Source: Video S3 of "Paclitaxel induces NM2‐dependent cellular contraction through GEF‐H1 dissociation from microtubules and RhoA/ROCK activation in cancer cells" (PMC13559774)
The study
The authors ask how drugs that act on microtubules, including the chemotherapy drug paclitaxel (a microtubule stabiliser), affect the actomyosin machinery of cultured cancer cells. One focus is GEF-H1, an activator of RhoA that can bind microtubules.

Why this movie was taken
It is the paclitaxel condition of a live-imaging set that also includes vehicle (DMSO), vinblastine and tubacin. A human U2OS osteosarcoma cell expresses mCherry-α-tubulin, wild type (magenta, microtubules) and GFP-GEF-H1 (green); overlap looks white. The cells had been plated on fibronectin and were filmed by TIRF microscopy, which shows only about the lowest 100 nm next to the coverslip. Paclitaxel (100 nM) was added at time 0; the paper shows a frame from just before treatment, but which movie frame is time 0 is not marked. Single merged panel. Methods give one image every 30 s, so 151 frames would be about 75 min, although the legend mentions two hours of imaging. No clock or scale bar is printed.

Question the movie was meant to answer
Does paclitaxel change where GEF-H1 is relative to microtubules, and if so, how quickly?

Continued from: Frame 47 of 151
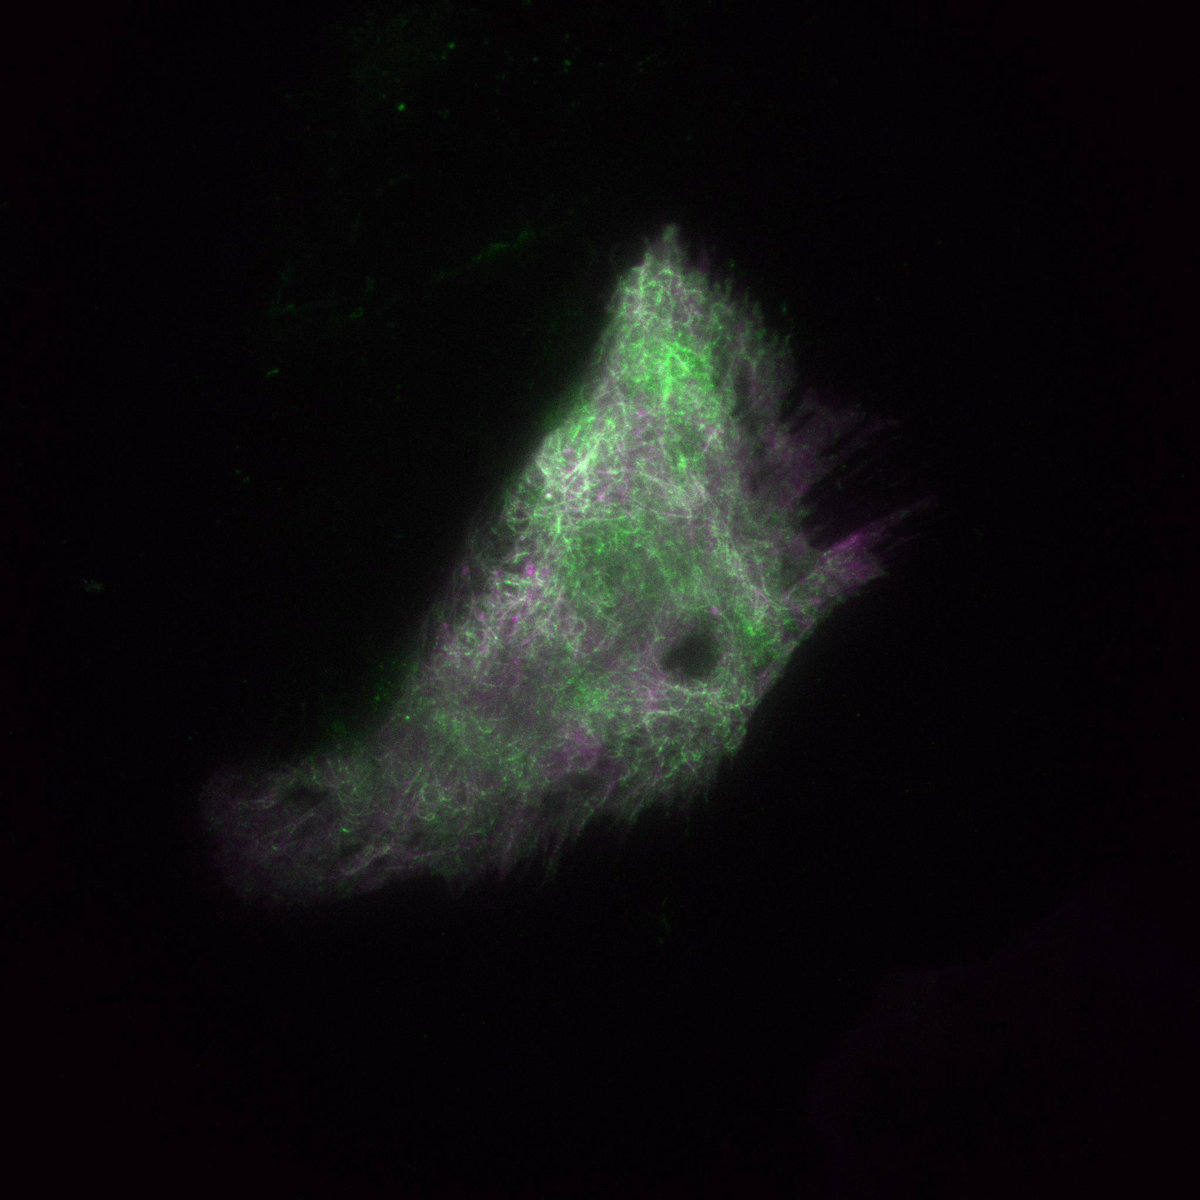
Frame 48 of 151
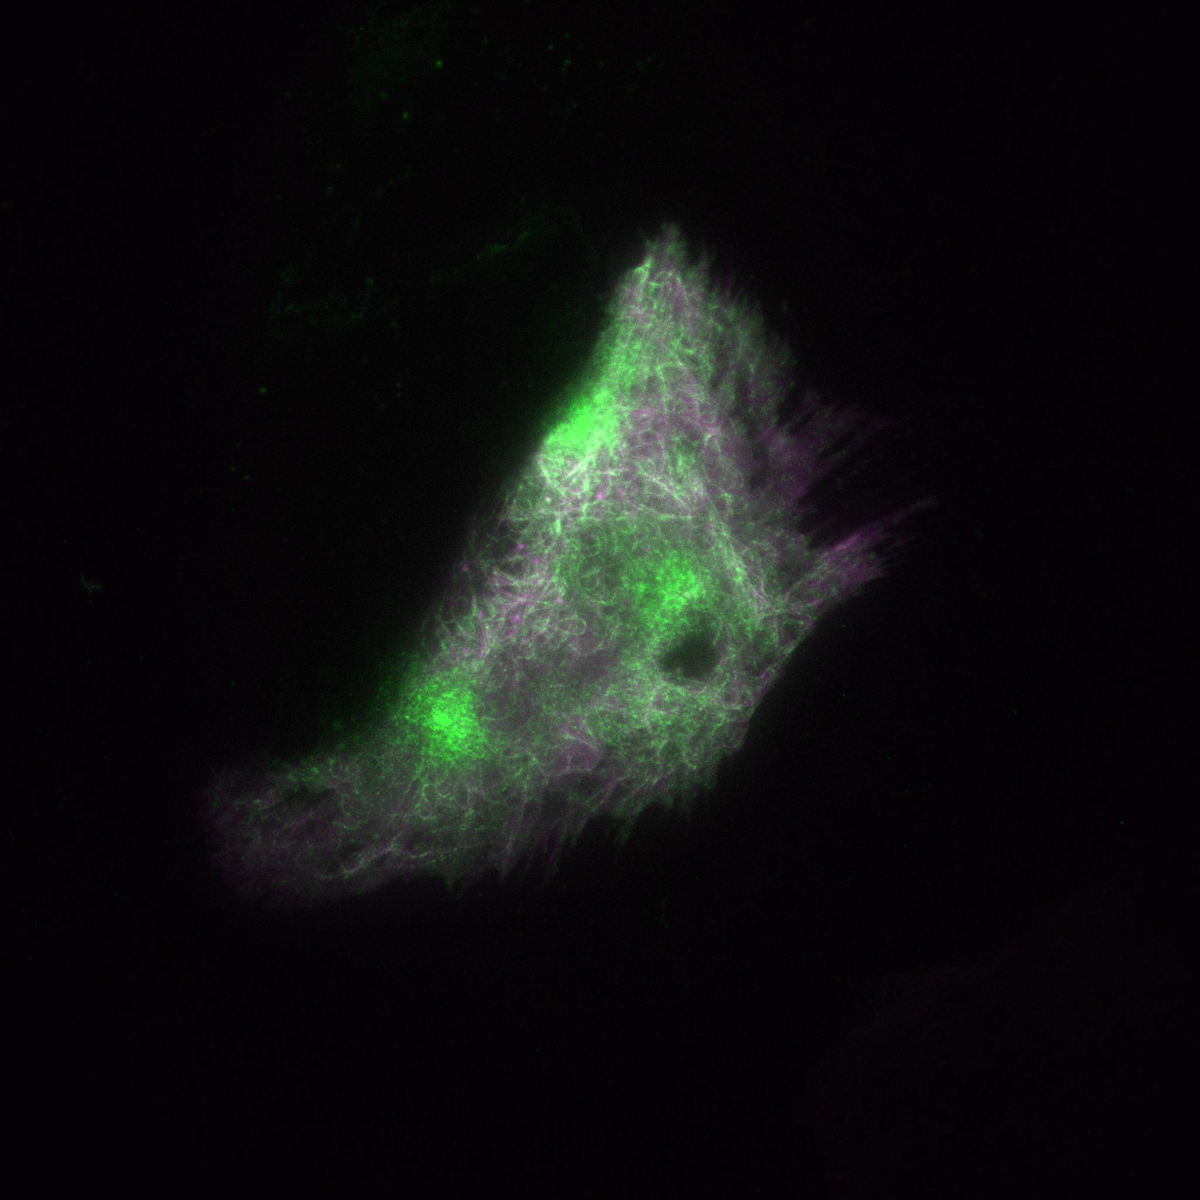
GEF-H1 is pulsing again at the cell base, in three separate places at once, roughly nine recorded minutes after paclitaxel. The tail base and the area above the dark void, both empty 30 seconds earlier, refill with grainy GEF-H1, and an intense patch appears along the margin where the narrow end meets the body. The tail base has now been filled in alternate frames, suggesting a cycle of about a minute, though one image per 30 seconds could disguise a faster one.

The pulse inside the narrow end fades as the neighbouring margin lights up, as if activity spread sideways, but the other patches are too distant to belong to that front. Several cortical sites are therefore probably firing locally and recovering quickly, perhaps fed by a shared mobile pool.

Tubulin shows no comparable surge, and GEF-H1 still coats microtubules between patches, so release remains partial. The outline has not changed in these 30 seconds.

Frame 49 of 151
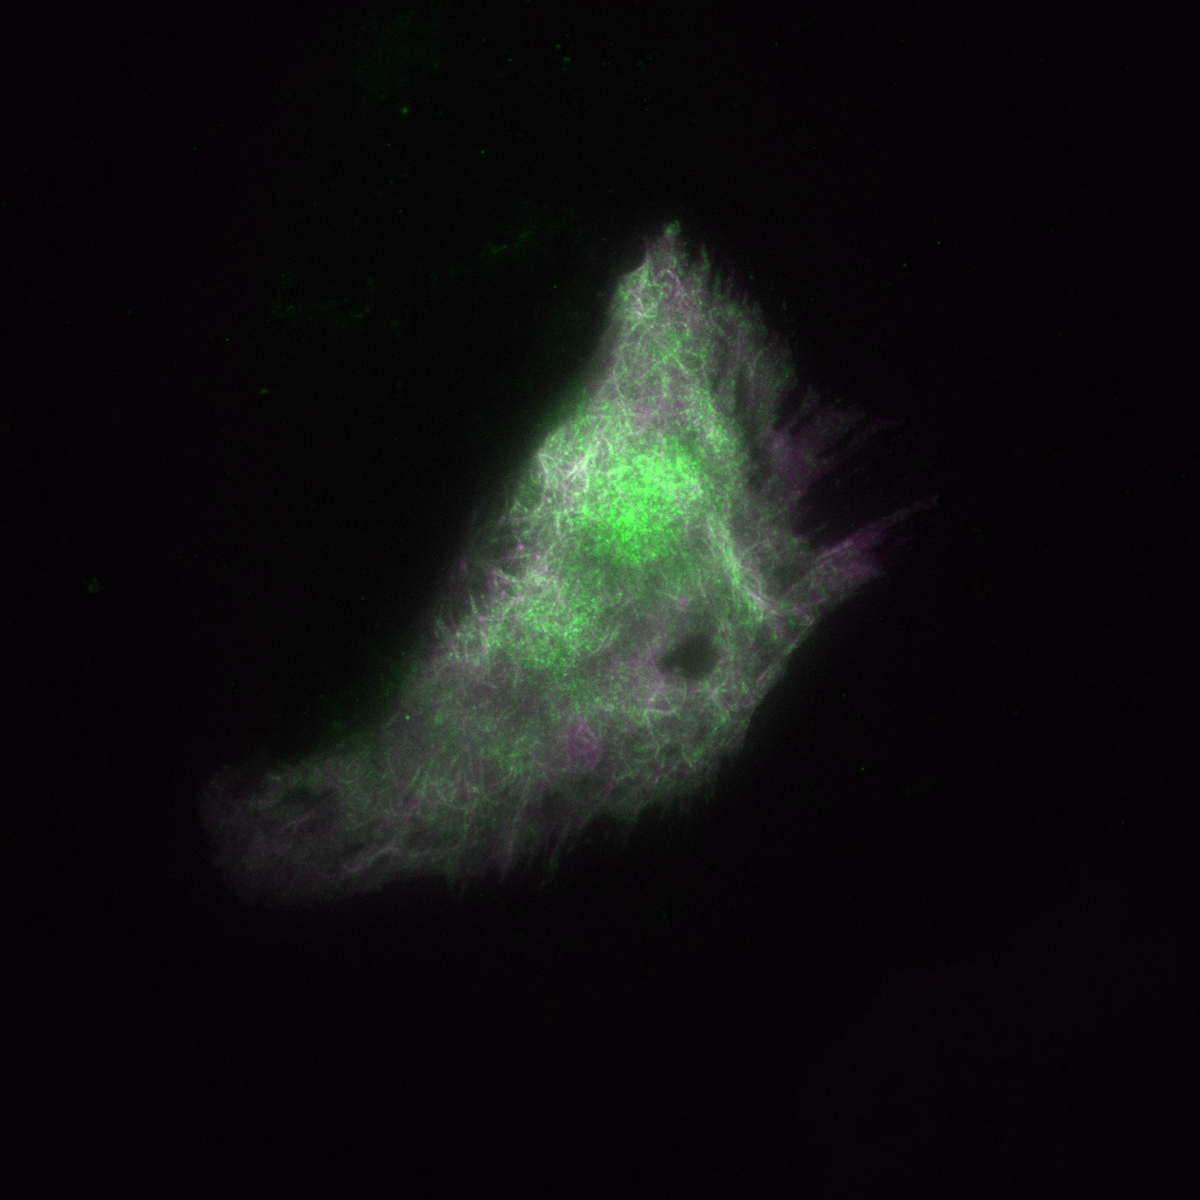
GEF-H1 has left all three of its previous sites and been recruited to cortex between them, so the pulses look like activity moving across the cell base. The margin, void and tail-base patches are gone within 30 seconds. A broad, grainy patch now fills the centre between the margin and void sites, and a weaker one lies between the void and the tail base. Cortex that has just fired staying briefly quiet while its neighbours fire is what an excitable RhoA–GEF-H1 loop would predict. Travelling waves, perhaps merging in the centre, would look the same as separate new pulses at this frame rate.

The tail base is empty again, extending its alternate-frame pattern, though a faster rhythm could still be hidden.

Tubulin does not surge with the patches. GEF-H1 still coats microtubules in the narrow end and along the body's edges, but its filaments around the void and tail base are fainter. That could be further unbinding into the mobile pool, or slight defocus, since tubulin there is softer too. The outline still shows no clear contraction.

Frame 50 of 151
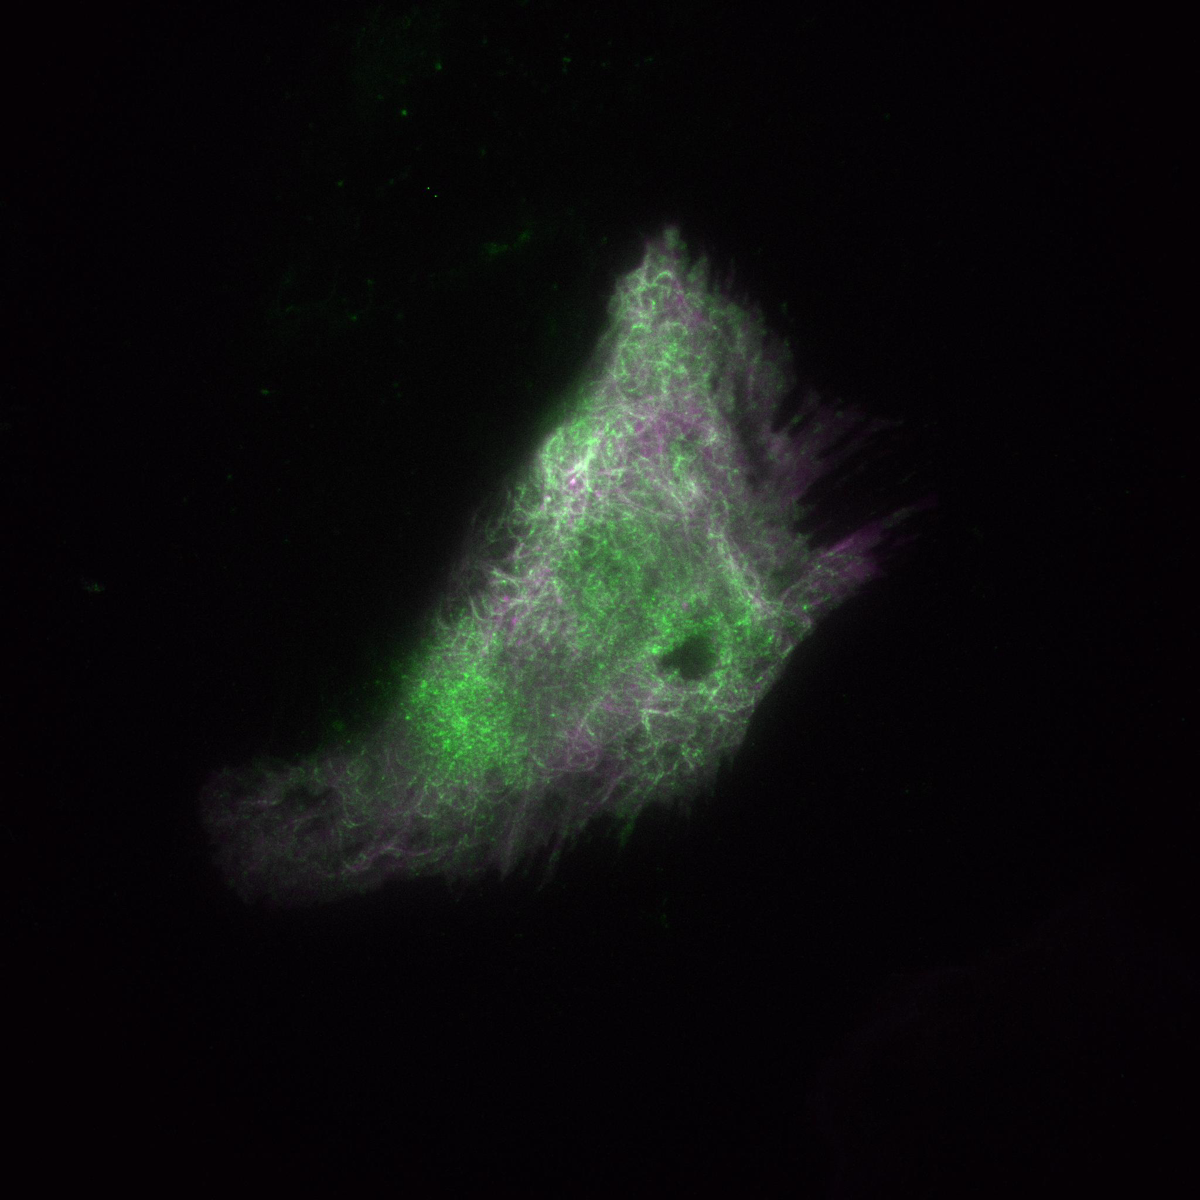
GEF-H1 recruitment has returned to the tail base, while the two sites active 30 seconds ago have switched off. The tail base has now filled at frames 46, 48 and 50 and emptied at 47 and 49. This supports a local cortical oscillator with a cycle of about a minute, or a faster one sampled too slowly. The new patch adjoins the weaker patch of the last frame, so a wave spreading tailward is equally possible. Weaker grainy GEF-H1 also appears around the void and just below the former central patch, probably smaller pulses or fading remnants.

Where the large central patch was, microtubules reappear, some carrying GEF-H1, others nearer the narrow end rich in tubulin but poor in GEF-H1. That could reflect lattice that has lost GEF-H1 to the mobile pool. Filaments elsewhere look more strongly coated, but tubulin has sharpened too, so the fainter filaments at frame 49 were probably partly defocus rather than further unbinding. The cell outline still shows no clear contraction.

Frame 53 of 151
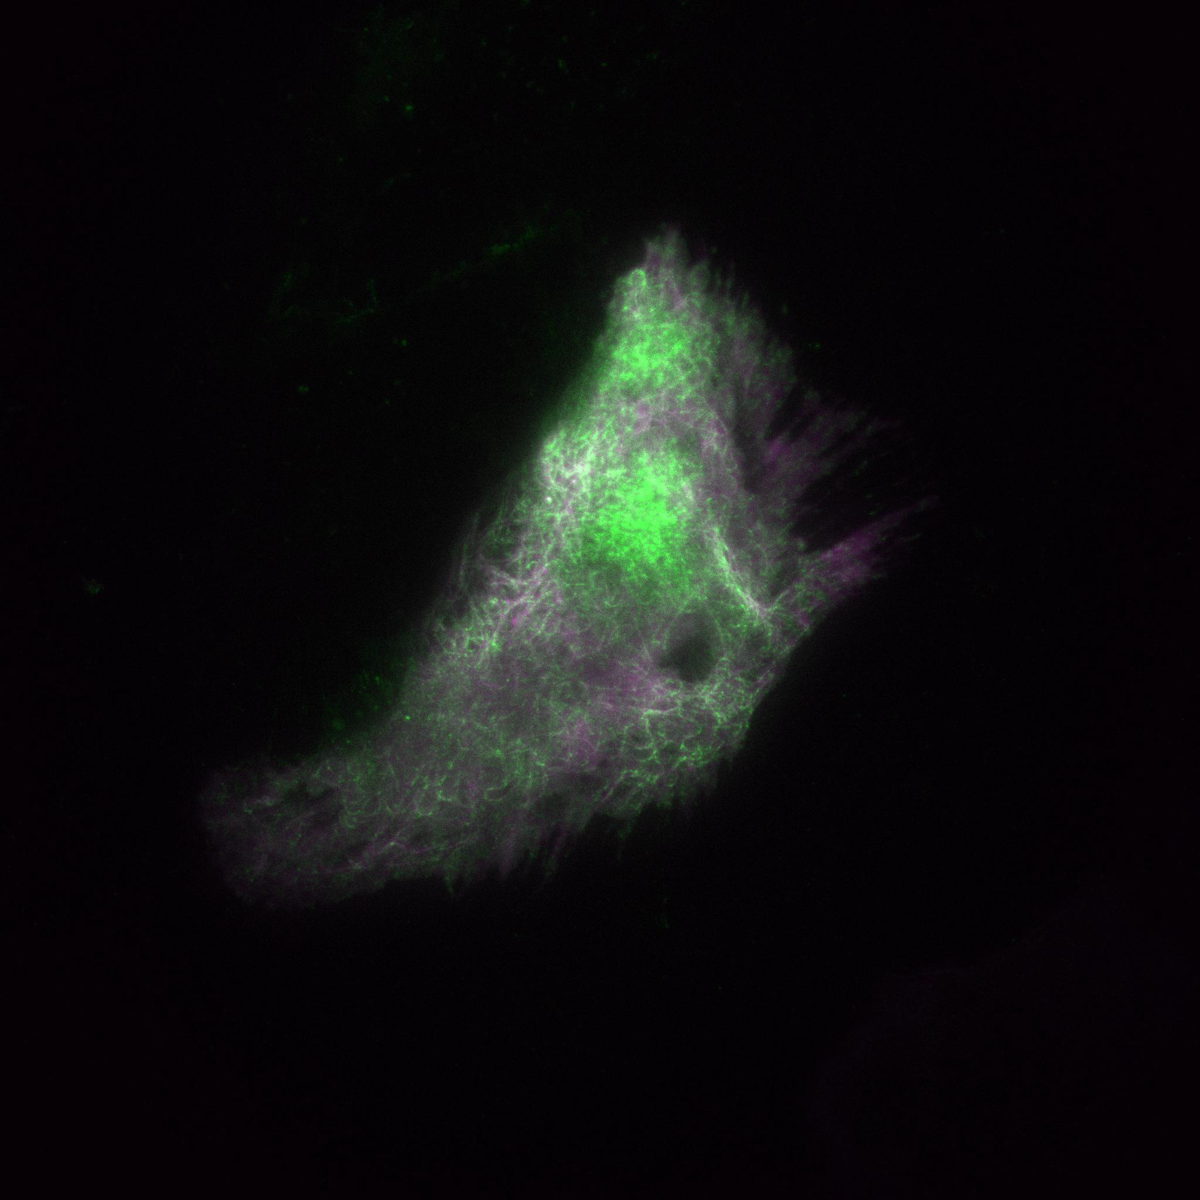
The basal cortex keeps handing GEF-H1 recruitment from one site to another, about eleven recorded minutes after paclitaxel. The margin where the narrow end meets the body lights up, and 30 seconds later it has switched off while the neighbouring centre fills with grainy GEF-H1. The same order occurred two minutes earlier, at frames 48 and 49. A travelling wave would do this, but two examples are too few to show a fixed route, and coupled local oscillators would look alike.

The narrow end flares together with the centre this time, whereas before the earlier margin pulse it came first, so propagation there varies. The tail base empties, refills and empties again, extending its alternate-frame pattern. Different sites may have different periods, or sampling may hide the true ones.

Tubulin does not surge with the patches, and vacated sites again show GEF-H1-coated microtubules, so release remains partial. The outline is essentially unchanged over this interval.

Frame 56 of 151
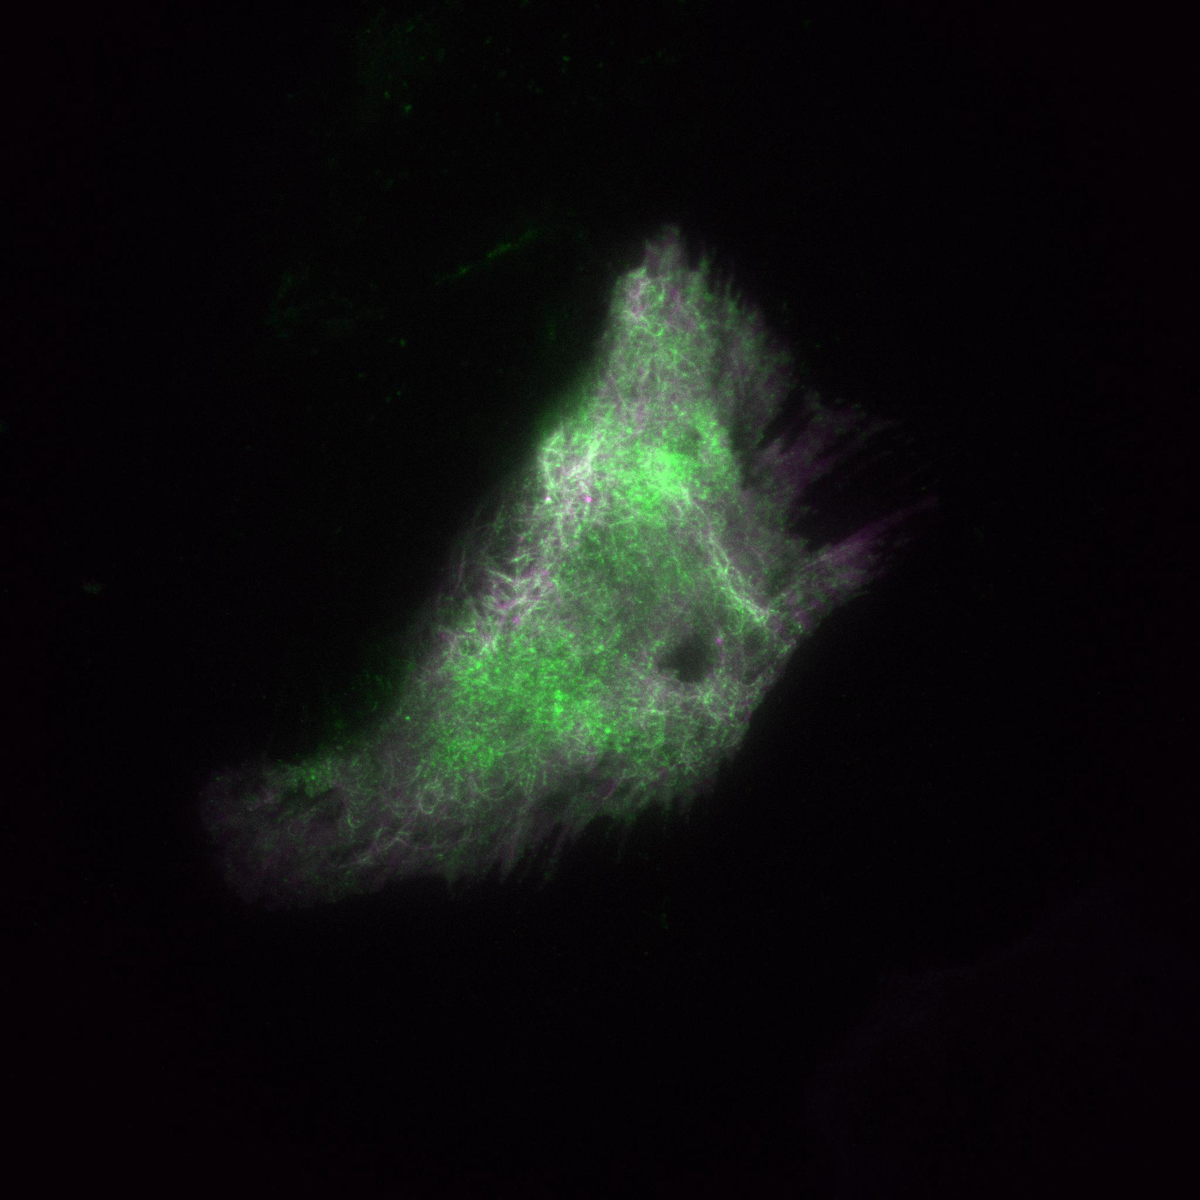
GEF-H1 keeps cycling on and off the basal cortex about 13 recorded minutes after paclitaxel, but the route varies. The centre and narrow-end patches shut off within 30 seconds, while GEF-H1 appears around the void and at one edge of the tail base. Those then fade as the centre refills, slightly closer to the void. Next, a broad patch covers the tail base and another forms where the narrow end joins the body, leaving only haze between them.

The centre has refired after about a minute without a strong preceding pulse at the margin, so it does not need that neighbour to start it. Several excitable sites, coupled by waves and drawing on mobile GEF-H1, could explain the pattern. The tail base keeps its alternate-frame pattern, though its patch varies greatly in size.

Tubulin does not pulse along, and GEF-H1 still coats microtubules along the margin and in the narrow end, so release remains partial. The cell outline is essentially unchanged over this interval: pulses this large do not bring an immediate contraction of the whole cell.

